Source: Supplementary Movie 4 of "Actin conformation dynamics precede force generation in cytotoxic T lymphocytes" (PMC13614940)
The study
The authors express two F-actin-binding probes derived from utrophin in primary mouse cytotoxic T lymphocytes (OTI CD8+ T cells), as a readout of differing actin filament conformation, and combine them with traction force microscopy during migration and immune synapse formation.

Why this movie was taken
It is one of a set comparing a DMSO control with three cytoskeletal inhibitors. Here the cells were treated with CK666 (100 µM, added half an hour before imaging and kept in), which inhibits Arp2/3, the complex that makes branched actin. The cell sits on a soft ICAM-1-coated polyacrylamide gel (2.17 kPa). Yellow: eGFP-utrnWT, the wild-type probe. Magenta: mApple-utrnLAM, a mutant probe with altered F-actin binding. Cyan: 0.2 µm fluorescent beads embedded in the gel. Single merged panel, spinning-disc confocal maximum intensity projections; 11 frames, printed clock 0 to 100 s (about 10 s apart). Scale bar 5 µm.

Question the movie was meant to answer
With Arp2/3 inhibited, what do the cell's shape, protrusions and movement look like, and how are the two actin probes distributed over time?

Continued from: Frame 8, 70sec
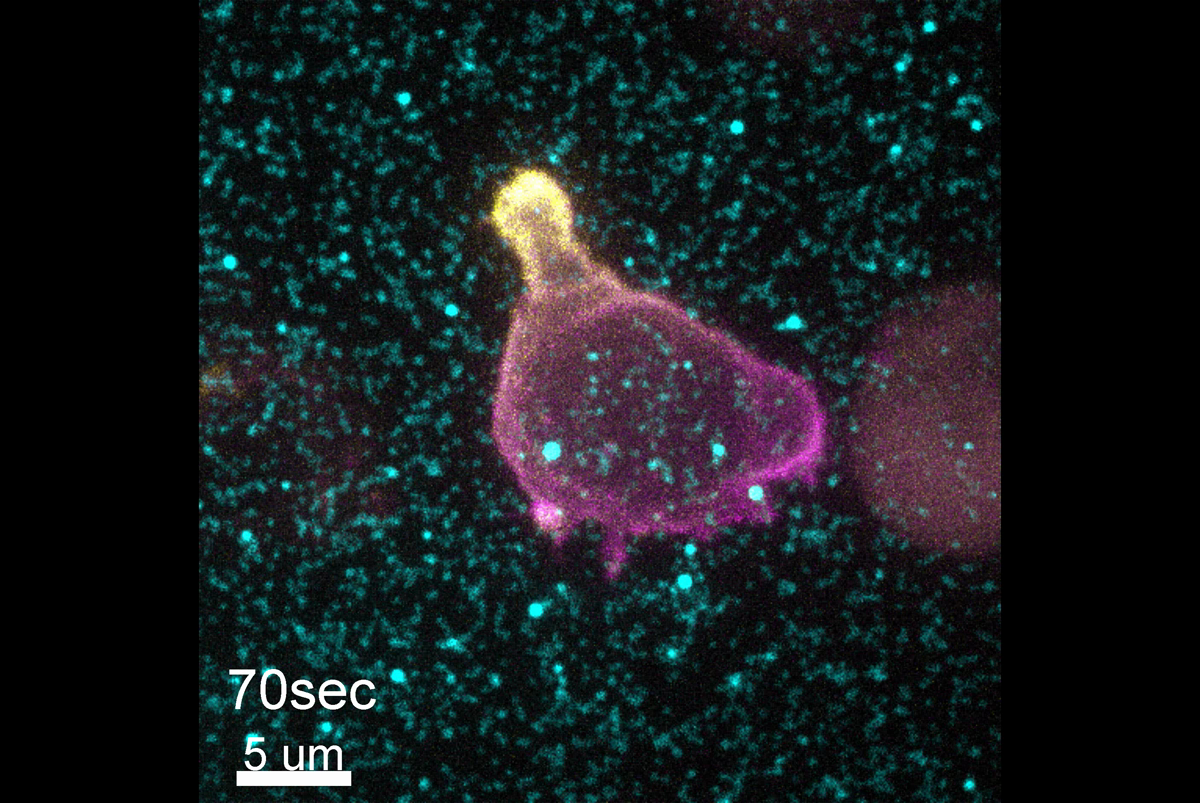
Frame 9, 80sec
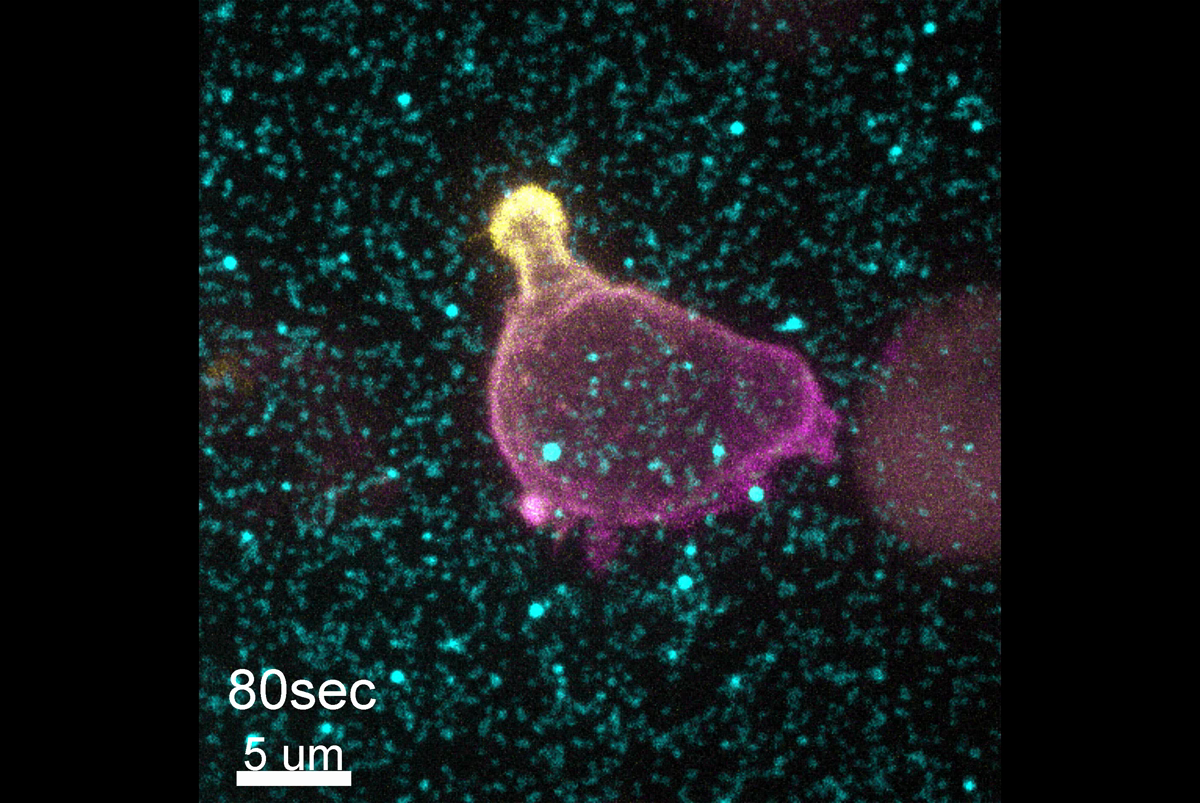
The T cell now contracts from both ends and gains ground only at its corner facing the neighbour. The lobe tip draws in by about 0.6 µm, and most of the broad leading edge also withdraws by a similar amount, losing several short spikes; just below the corner the edge pulls back by about 2 µm. The knob shifts about 0.9 µm away from the neighbour and toward the lobe, and the longest spike becomes shorter, broader and dimmer. This looks more like reshaping or slight turning than forward travel.

At the corner, a jagged utrnLAM-rich patch stands more than 1 µm outside the cortex, which persists as a line behind it. Only about half of that is new ground; the rest is exposed because the cortex itself has drawn back. Its pointed outline is unlike the earlier smooth bleb. It probably combines spikes left anchored as the edge retracts with some new filopodial growth, perhaps with a small sheet between them, so residual Arp2/3 activity cannot be excluded.

utrnWT still caps the lobe and now lines both neck walls more distinctly, consistent with sustained rear actomyosin contraction. The beads remain nearly still.

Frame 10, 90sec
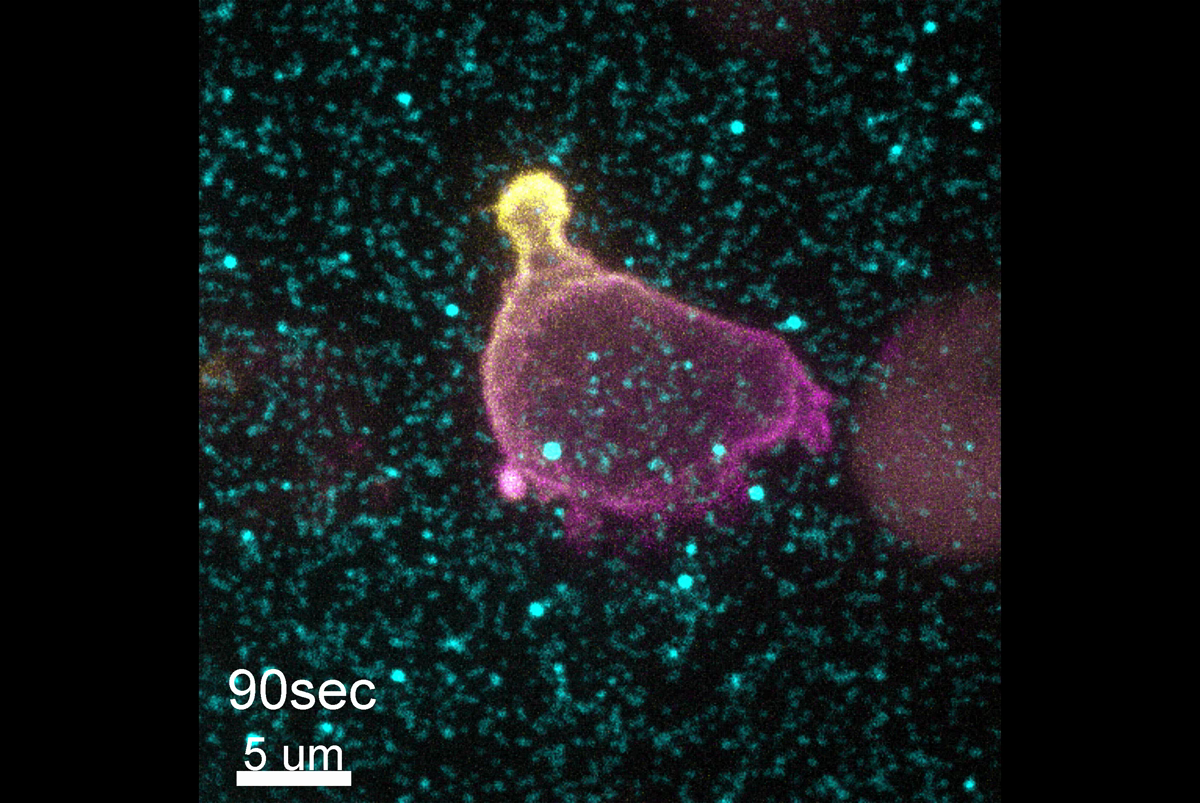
The T cell's body now shifts backward, lobe first: the lobe tip moves outward by about 0.6 µm, the body's shoulder follows by a similar amount, and most of the wide end's cortex withdraws. The beads stay nearly fixed, so this is a real reversal, probably contraction at the wide end with too little adhesion there to hold the front in place. It is one short step against the lobe's longer inward travel, and each probe keeps its own end, so the cell is hesitating rather than repolarising.

At the same time, a faint utrnLAM-rich fringe appears outside the withdrawing lower cortex and reaches about 0.5 µm past the previous outline near its middle, onto gel that was bare. New protrusion is therefore starting just as the cortex behind it pulls in; whether it is a thin sheet or clustered filopodia cannot be told at this brightness. At the corner facing the neighbour, the cortex pulls back by up to about 1 µm while the jagged utrnLAM-rich patch moves much less, so the patch is probably partly anchored to ICAM-1. The knob is carried about 1.4 µm along the cell's edge.

utrnWT stays concentrated in the slightly narrower lobe as it moves outward, so its enrichment does not depend on that end withdrawing.

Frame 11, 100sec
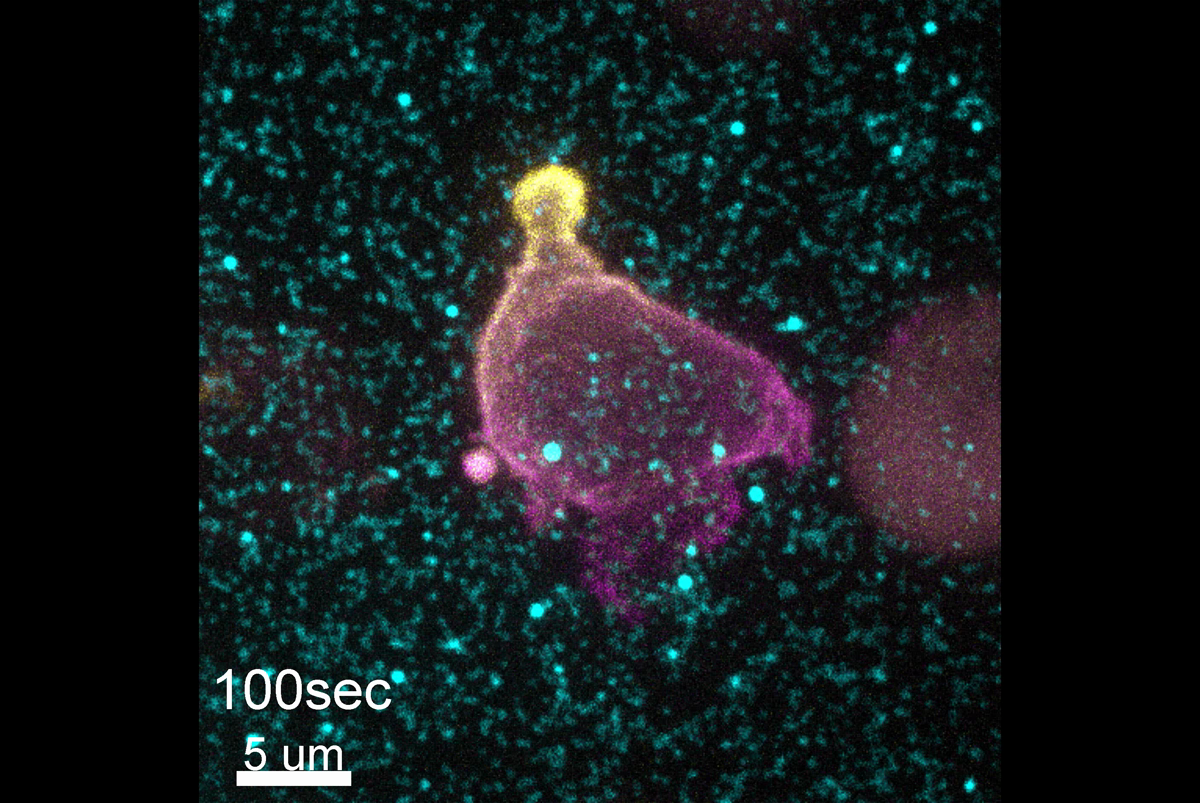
The T cell now throws out its largest protrusion yet: the faint fringe at the wide end grows into a thin, ragged utrnLAM-rich sheet, about 7 µm across its base, reaching 2 to 2.5 µm beyond the fringe's last limit. Because the sheet covers new gel while the body cortex persists as a broken line behind it, this is real extension. Its jagged, pointed outline argues against a simple bleb. Filopodia with membrane between them, or a lamellipodium from residual Arp2/3 activity, are likelier; its speed, about 0.25 µm/s, does not decide between them. In fibroblasts lacking Arp3, long filopodia can serve as tracks along which cytoplasm fills the space between them (PMC7882613).

The body does not follow. The corner facing the neighbour pulls back by nearly 1 µm, while the knob shifts about 1.7 µm away from it and now stands almost clear of the cell edge, joined at most by a narrow contact. The lobe swings about 0.7 µm toward the neighbour's side, keeping its utrnWT, which is present only weakly in the sheet. Opposite probe enrichment therefore outlasts unstable protrusion and repeated reversals. Beads beneath the sheet stay nearly still, so any traction is too small to see by eye.

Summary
A T cell crawls by coupling cortical actin to ICAM-1: new filaments extend the front while actomyosin contracts the rear. With Arp2/3 inhibited, this cell keeps a front and a rear but coordinates them poorly. From 0 to 80 s the lobe, probably a uropod, draws in by about 5.5 µm and narrows from over 5 to under 4 µm. The wide end does not advance overall, so the cell shortens along its original axis from about 22 to 15.5 µm and its body widens; much of the movement is rear retraction and rounding rather than travel. The wide end advances at 10 s, withdraws at 20–30 s and re-advances partly at 40 s. A smooth, bleb-like protrusion grows beside the neighbour at 50–60 s and merges with the body by 70 s. The body shifts lobe-first at 90 s while a faint fringe starts at the front, and by 100 s that fringe is a ragged sheet with the body still behind it. Throughout, utrnWT increasingly concentrates in the lobe while utrnLAM fades from it and dominates the wide end and its protrusions. Gel beads near the cell move no more than distant ones, typically less than 0.05 µm, so no local traction is detectable in this movie.

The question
Largely answered for this one cell. It is elongated, with a blunt wide end, neck and narrowing lobe (0–80 s). Its protrusions are intermittent: spikes from 20 s onward, a smooth bulge at 50–60 s, a jagged corner at 80 s and a ragged sheet at 100 s. Movement is halting, with withdrawals at 20–30 s and 90 s; the cell's centre ends only about 2.5 µm from its start. The DMSO cell in the companion movie travels about 14 µm in the same time behind a broad, continuous utrnLAM-rich lamella, so loss of a steady lamella and of persistence fits Arp2/3 inhibition, though one cell each cannot prove it. The probe distribution is clear: both line the cortex at 0 s, utrnWT caps the lobe by 50 s, and utrnLAM dominates the opposite end through 100 s. The DMSO cell has the same arrangement, utrnLAM in front and utrnWT behind, so Arp2/3 activity at its normal level is not needed to keep it. The probes alone do not establish filament conformation or force.

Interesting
First, probe segregation sharpens as the lobe narrows (0, 30, 50, 80 s). utrnWT brightness in the lobe rises by about three quarters while utrnLAM falls by about 40%, so their ratio roughly triples. Whole-cell utrnWT stays nearly constant and the neighbour's probe balance is steady, which argues for redistribution rather than bleaching. Rear compaction may favour utrnWT binding or exclude utrnLAM, but the companion cell treated with a blebbistatin derivative still has utrnWT behind and utrnLAM in front, so full myosin activity is probably not required for the asymmetry itself. Swapped fluorophores, a total-actin label and myosin inhibition on top of CK666 would test it.

Second, the knob, containing both probes, moves about 6 µm around the cell's edge, away from the neighbour, and is almost clear of it at 100 s. It may be a membrane remnant carried by cortical flow or by body rotation. The movement is clear, its identity unknown; a membrane dye plus actin speckle tracking would help.

Third, a broad utrnLAM-rich sheet appears within 10–20 s despite CK666, without pulling the body forward. Residual Arp2/3 activity or membrane between formin-built filopodia could explain it; I cannot choose. Other work shows both alternatives to a lamella: blebs in Arp3-depleted cytotoxic T cells (PMC7028084) and FMNL-dependent filopodia in Arp3-null fibroblasts (PMC7882613). Arp2/3 localisation, genetic Arp2/3 loss and formin inhibition, with faster imaging and force measurements of higher sensitivity, would separate these and test for weak adhesion.

